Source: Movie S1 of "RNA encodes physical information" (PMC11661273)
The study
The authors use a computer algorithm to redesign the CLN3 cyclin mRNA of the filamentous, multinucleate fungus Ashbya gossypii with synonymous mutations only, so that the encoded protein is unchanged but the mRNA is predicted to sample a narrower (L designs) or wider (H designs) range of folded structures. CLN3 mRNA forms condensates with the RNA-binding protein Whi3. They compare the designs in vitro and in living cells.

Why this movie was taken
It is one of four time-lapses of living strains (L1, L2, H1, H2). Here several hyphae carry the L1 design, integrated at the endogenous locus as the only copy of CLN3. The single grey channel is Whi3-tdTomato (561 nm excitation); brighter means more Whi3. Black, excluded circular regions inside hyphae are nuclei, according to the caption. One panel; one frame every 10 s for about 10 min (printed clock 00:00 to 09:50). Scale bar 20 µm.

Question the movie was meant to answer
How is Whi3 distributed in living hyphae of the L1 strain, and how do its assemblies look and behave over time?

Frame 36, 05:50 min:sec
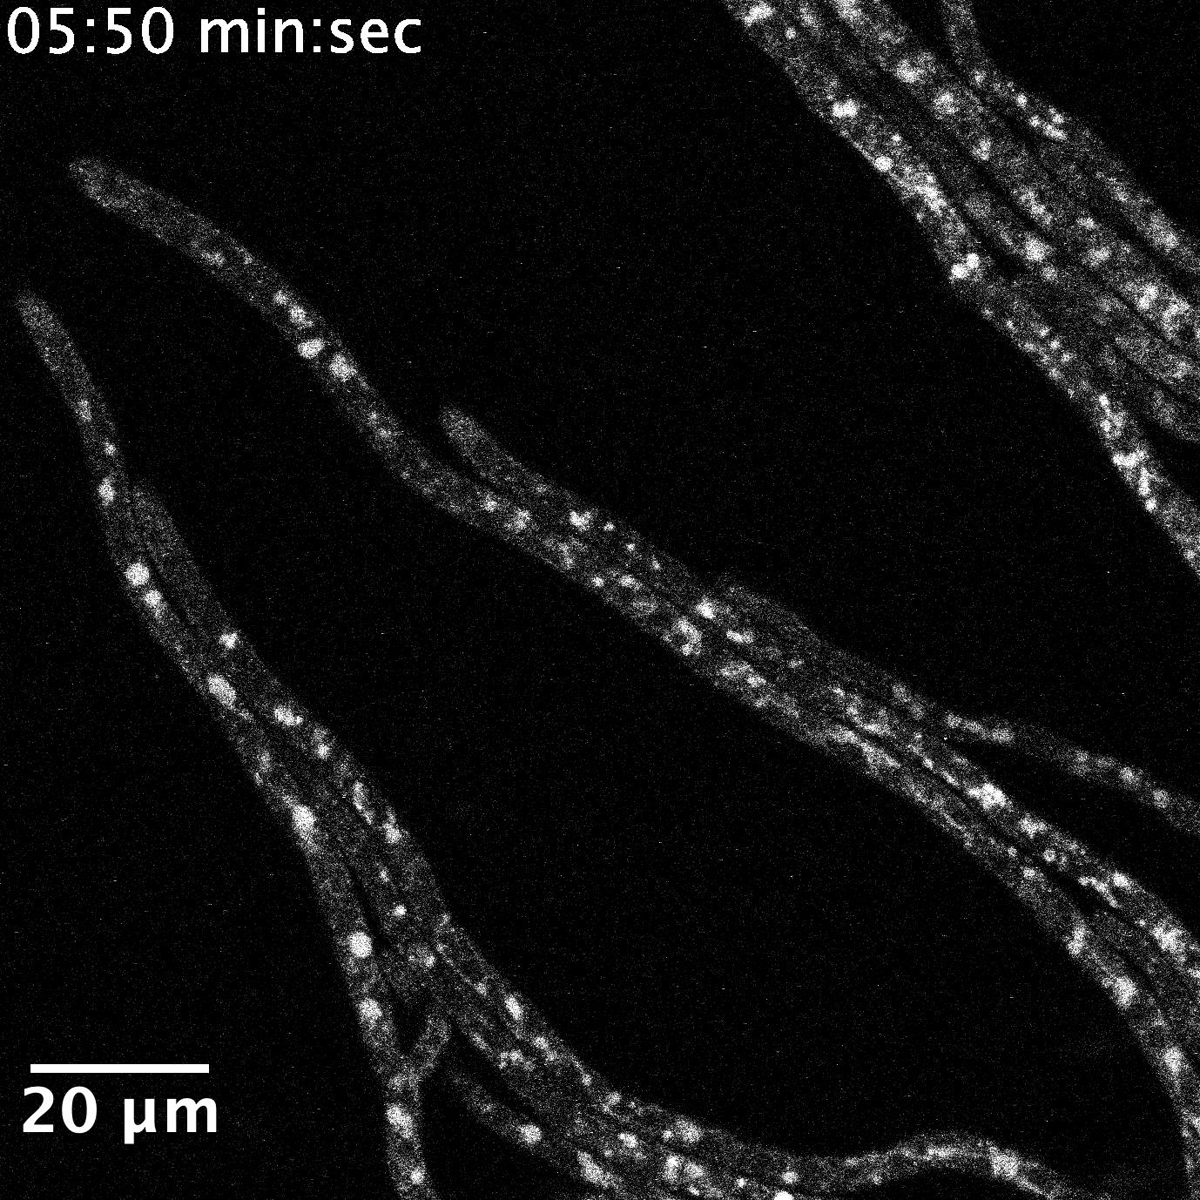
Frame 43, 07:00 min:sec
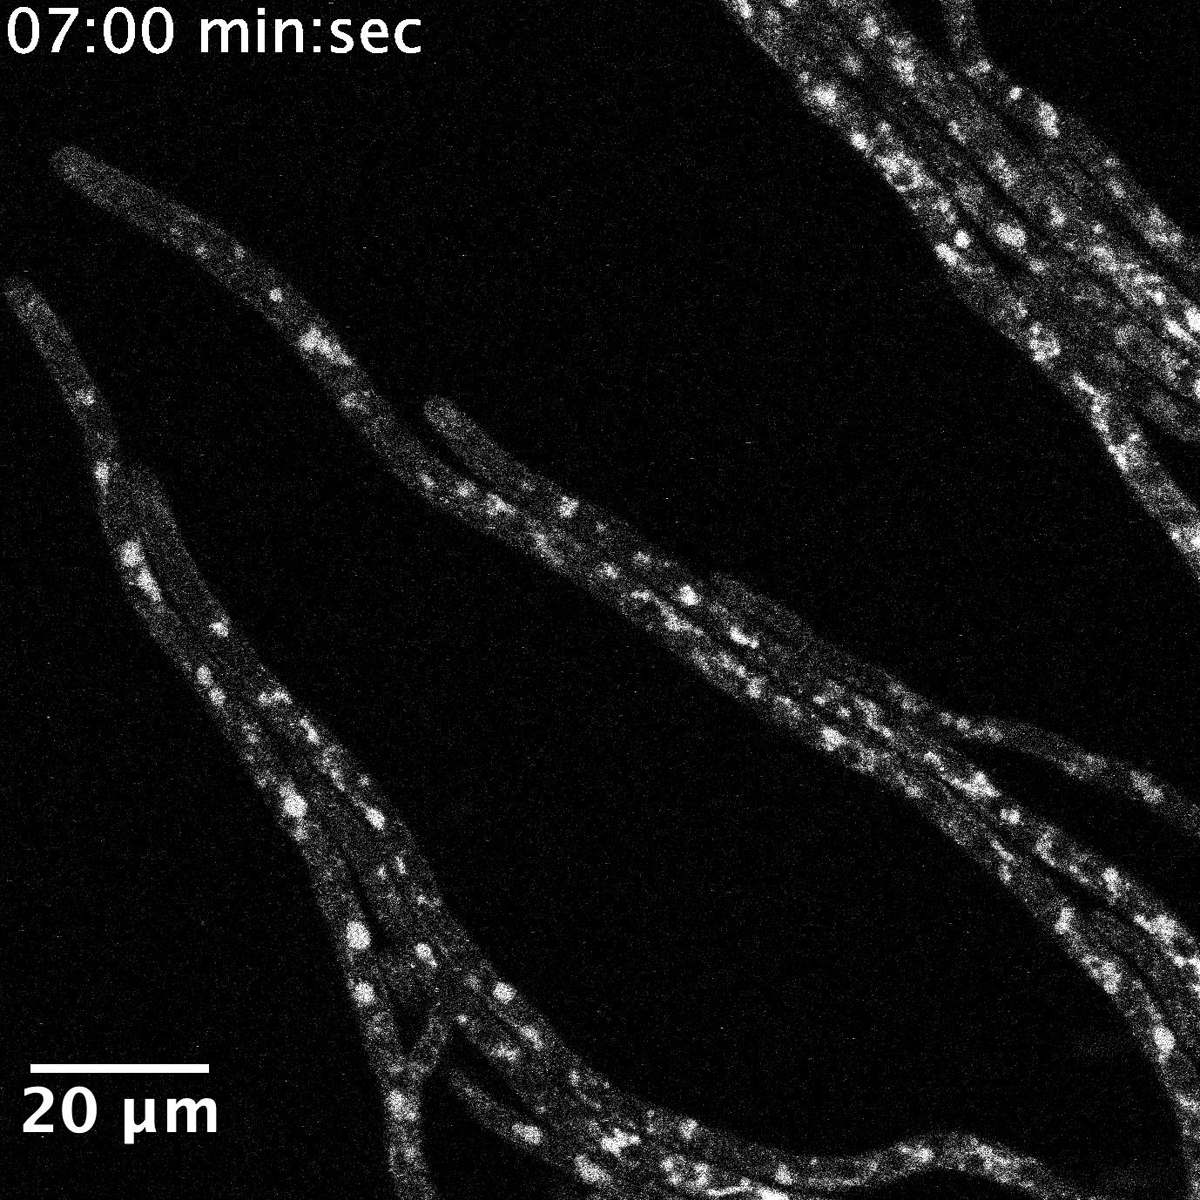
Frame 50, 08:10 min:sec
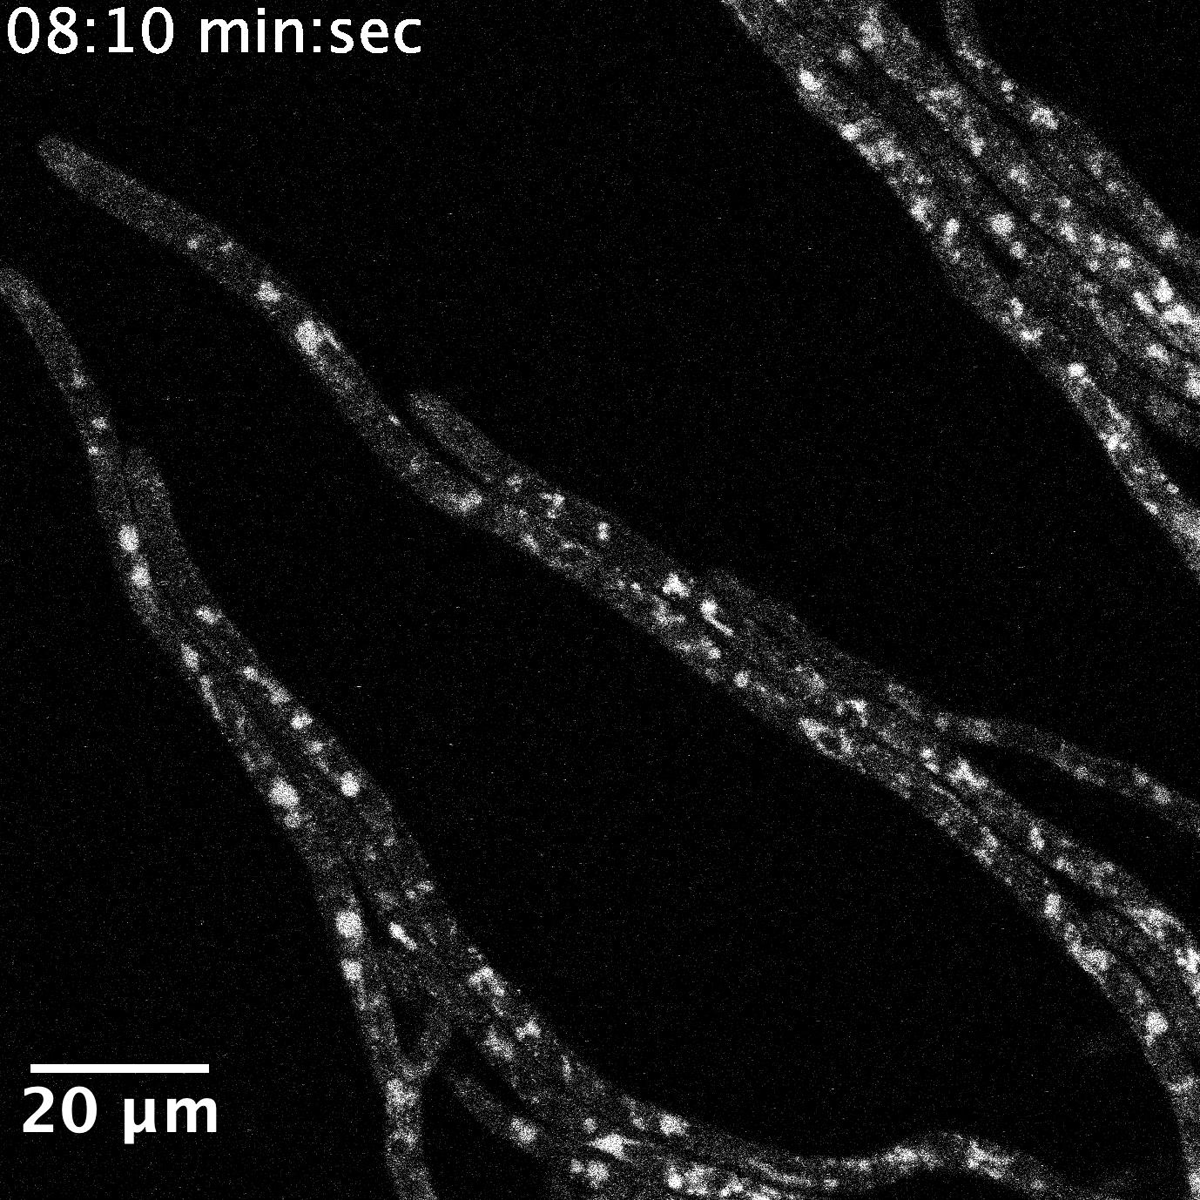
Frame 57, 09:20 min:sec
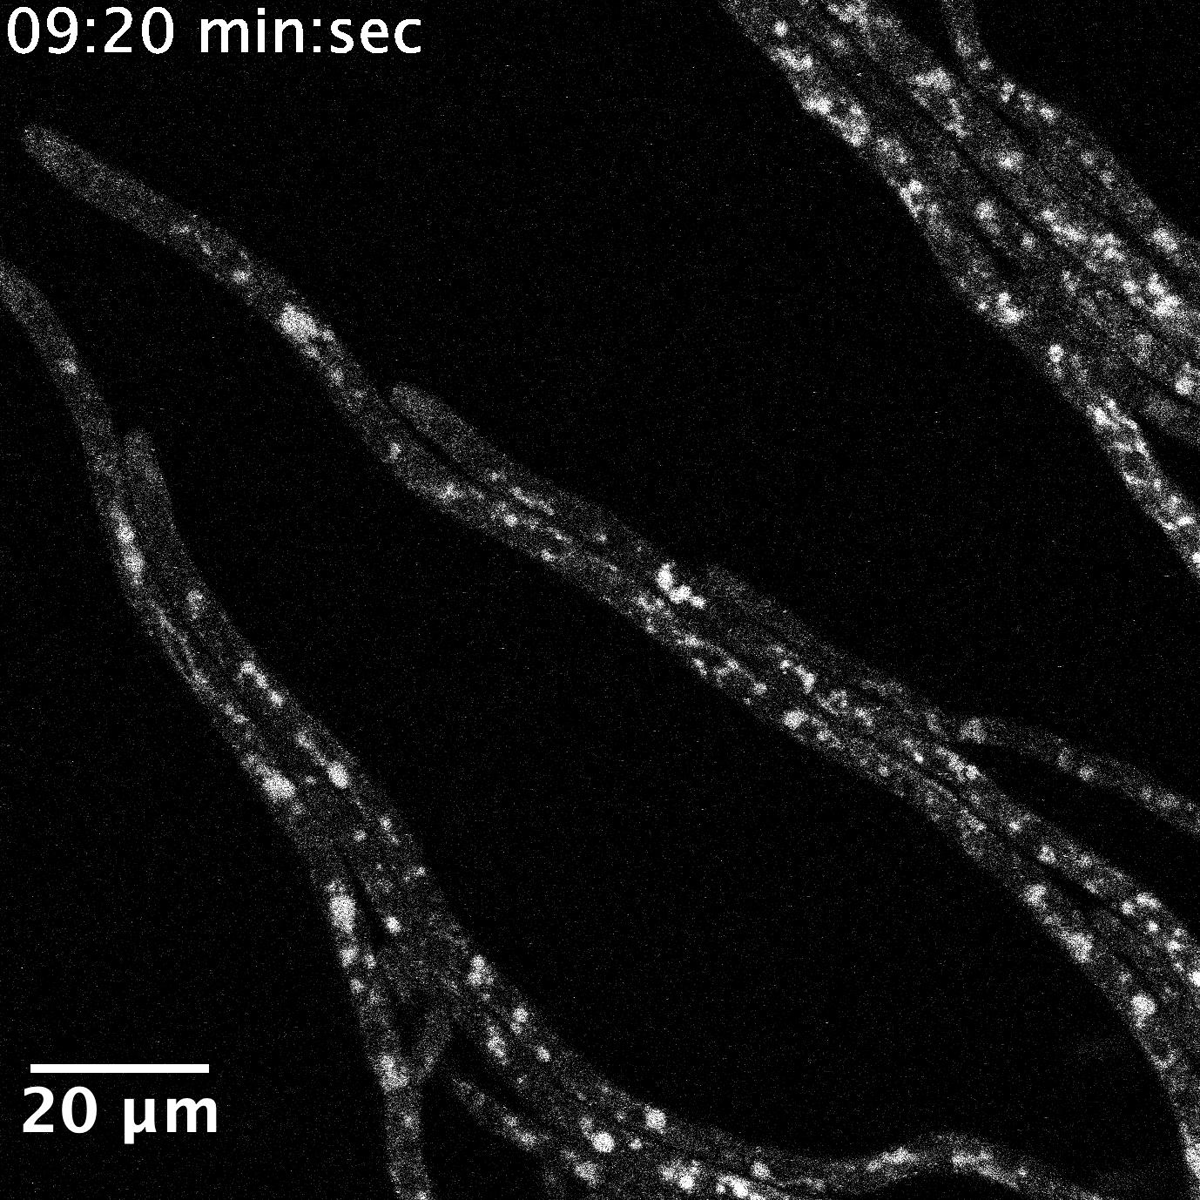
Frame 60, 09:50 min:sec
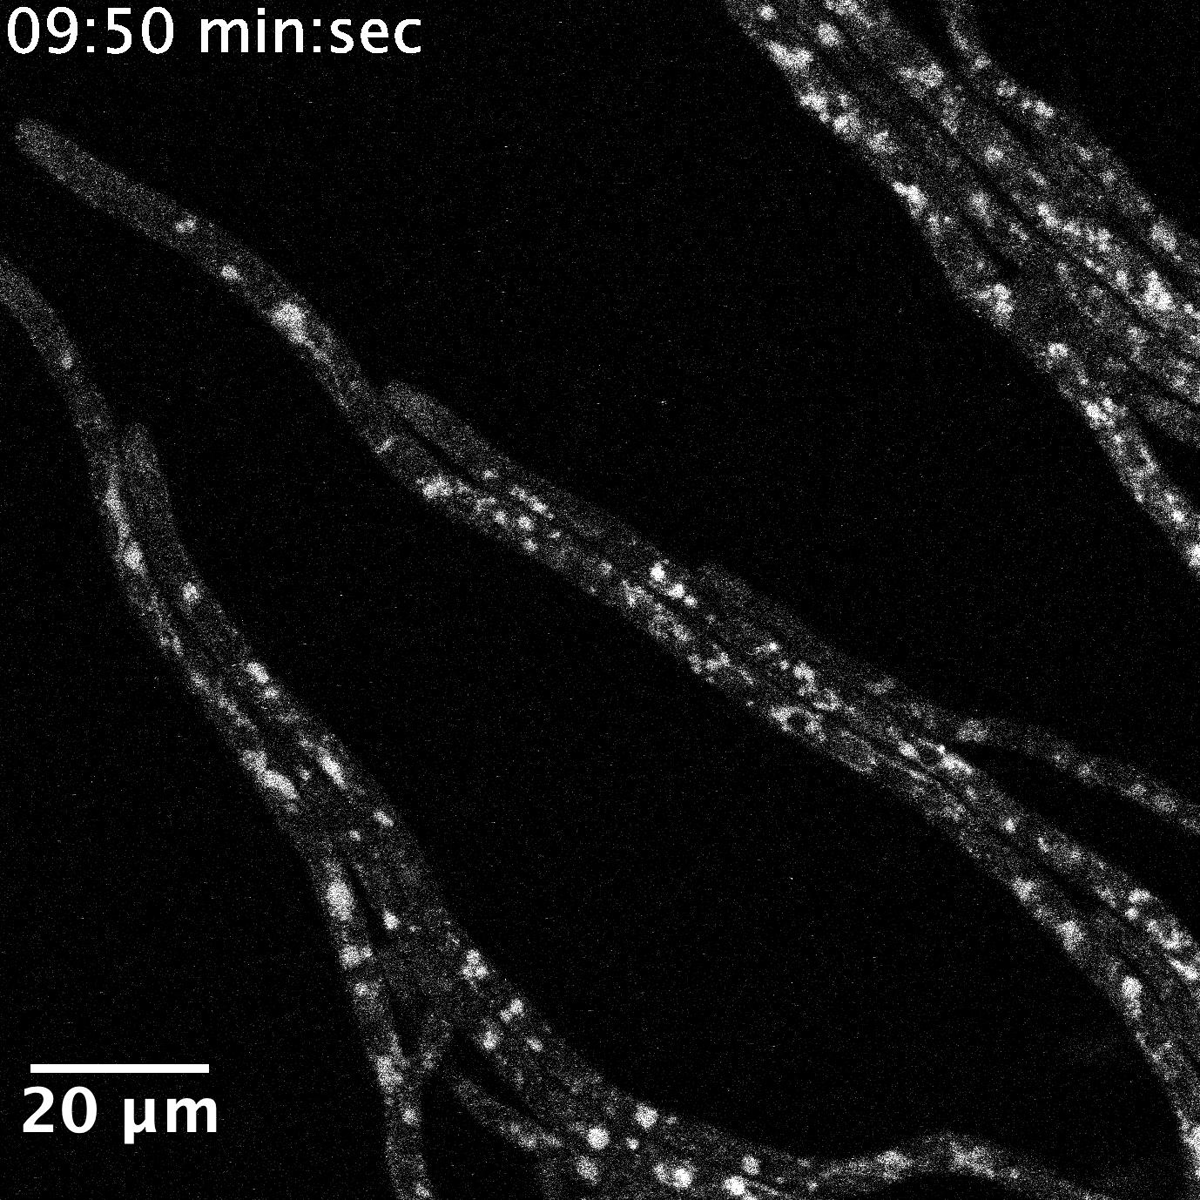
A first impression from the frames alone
One Whi3 body hooks, recovers, moves in a burst, becomes a straight rod and stalls. Seen: a body near the branch point changes position slowly for about 7 min, hooks at 06:40 and is compact again at 07:00. Between about 08:00 and 08:20 it shifts tipward by roughly 3 µm. At 08:10–09:10 it is a bright, straight rod, estimated at 3 µm long and aligned with the hypha. It then shortens and stays nearly in place to 09:50 while neighbours move on. Inference: it may have been pulled along a track or squeezed into a constriction or against a large organelle. Rapid recovery of a compact form suggests soft or elastic material. Different rotation or depth could mimic the rod.

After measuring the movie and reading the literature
A protein-RNA droplet stretches, jumps forward, then rounds up
In a living fungal filament, one droplet of the RNA-binding protein Whi3 stretched into a hook, shortened, jumped about 3.4 µm forward in 20 seconds while drawn out into a rod, stretched again without net advance and rounded up, as a soft droplet tugged from outside might.

First, what was not tested: there is one channel and one plane, so the force that moved this body is unknown, and the burst was seen in 1 body in 1 movie.

In L1 hyphae Whi3 gathers into bright bodies that drift slowly tipward. The first reader singled out one beside a branch point. It is firmly one object only from about frame 38; earlier it belongs to a cluster that sheds pieces. At 06:40 it draws out a curved tail, reaching about 4.1 µm, and is compact at about 07:30, not 07:00. Between 08:00 and 08:20 it travels 3.4 µm. The middle frame is informative: the rod's rear end sits where the body was and its front where the body will be. At 08:40-08:50 it stretches again to 3.9 x 0.97 µm, slips back about 1 µm, and rounds to 1.7 x 1.35 µm. There were at least two rod episodes, not one.

The jump is exceptional. Of 2,099 bright-body steps, 22 reach 1.5 µm, and on viewing all 22 only this body's pair is a clear jump of one isolated body. Stretching is not exceptional: 31 of 220 L1 tracks contain a candidate stretch and recovery, as do 6 of 25 in L2, but 0 of 17 in H2 and 0 of 5 in the very short H1 movie. The candidates include merges and beading; of 14 rod detections viewed, 2 bodies are clean.

Real deformation is likely. The body thins as it lengthens, and a simulated end-on rod does not look as wide as the compact form at the observed clipping. A second body in another hypha goes 2.3 x 1.8 to 5.0 x 1.3 and back to 2.3 x 1.9 µm. But the volume proxy scatters about two-fold, so volume conservation is unproven. The hypha shows no shared jump and no obvious narrowing at the site. A local pull through attached ER, a nucleus or a microtubule-linked structure fits best, as inference. Elastic recoil and surface tension cannot be told apart at 10 s sampling.

The paper already calls L1 and L2 condensates large, flowing and liquid-like, and Fig 3E shows one tapering over 117 s. Figs S14 and S15, as far as viewed, show fixed cells only. Needle-shaped condensates on microtubules and nuclei that stretch while moving actively are known elsewhere. This is a well-resolved example of a known behaviour; active hauling of a condensate remains a single-case possibility needing microtubule, ER and nuclear markers and faster 3D imaging.

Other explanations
1. Stiff rod or disc rotating through the focal plane (about 12%). For: no z data; compact core brighter (239 at f49, 192 at f54). Against: a face-on disc would be wide both ways. A clipped-image simulation of an end-on 0.97 µm rod gives 1.05-1.13 µm at the observed brightness and clipping; it reaches the observed 1.3 µm only when about 96% of core pixels are saturated, against 32% seen (assumes a Gaussian profile and a simple noise model).
2. Squeezing in a constriction (about 5-10%). For: it lies by the gap edge. Against: hypha about 4.2 µm wide there, neighbours 4.0-4.6 µm (one 2.8 µm reading nearby where hyphae overlap); the body is compact in the same place later. An unlabelled vacuole or nucleus pressing on it is not excluded.
3. Bulk cytoplasmic surge (about 20% for the burst). For: general tipward flow; the body ahead also slows late. Against: no shared jump at f49-51. Local shear beside an organelle is possible.
4. Two bodies mistaken for one (under 5% at f49-51; real before f38). Summed signal is 24k-41k over f40-60 and not constant, highest in the stretched frames.
5. Scan blur (under 5%). f50 spans both positions, but it narrows, and f53-54 rods have almost no displacement.
6. Whi3 coating a filament or ER tubule whose shape it takes (about 25%, overlapping with the main view). For: other thread-like signals; Fig S15 shows microtubules running along WT and H1 hyphae. Against: it rounds up in place within 30 s. No marker decides it.

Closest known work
Nearest: PMC11661273 (the source; keyword passages read, Figs 3, S14 and part of S15 viewed). Same strain; flowing liquid-like condensates, one elongating in Fig 3E. Left as new: a measured stretch, front-first jump and recovery of 1 body, and event counts.
PMC13627572 (opened, keyword passages): SMN condensates become needle-like along microtubules; nocodazole removes the needles; wetting along filaments proposed. Differs: mammalian osmotic stress; no stretch and recoil in seconds in the passages read.
PMC6775453 (opened, keyword passages): Phytophthora nuclei stretch when moving actively on microtubules and often round up when passive. Differs: nuclei, oomycete.
PMC13537349 (opened, keyword passages): Ashbya CLN3 binding-site mutants, live Whi3 puncta intensity; no deformation found there.
PMC9917509 (abstract only): Whi3 mnemon associates with ER membrane in budding yeast.
PMC8514506 (abstract only): condensates are viscoelastic and relax at a finite rate.
Membrane-bound Whi3 condensates in Ashbya: recalled; not retrieved.

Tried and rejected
Stage drift; the phase-correlation estimate in a check followed moving bodies and was discarded. Motion blur. Face-on disc. End-on rod widened by clipping (simulation). Narrow site. A nuclear hole beside the rod: images too noisy to decide. Bursts as a recurrent behaviour: rejected, only this body in the gallery of 22 large steps. Strict constant volume: not demonstrated. Rod counts in a check were contaminated by scale-bar text and are not used; a check masks the text. End-tracking in a check jumped to another body at f36, 38 and 39; those rows were ignored. The first pixel size (0.104 µm) included the bar's label and was corrected.

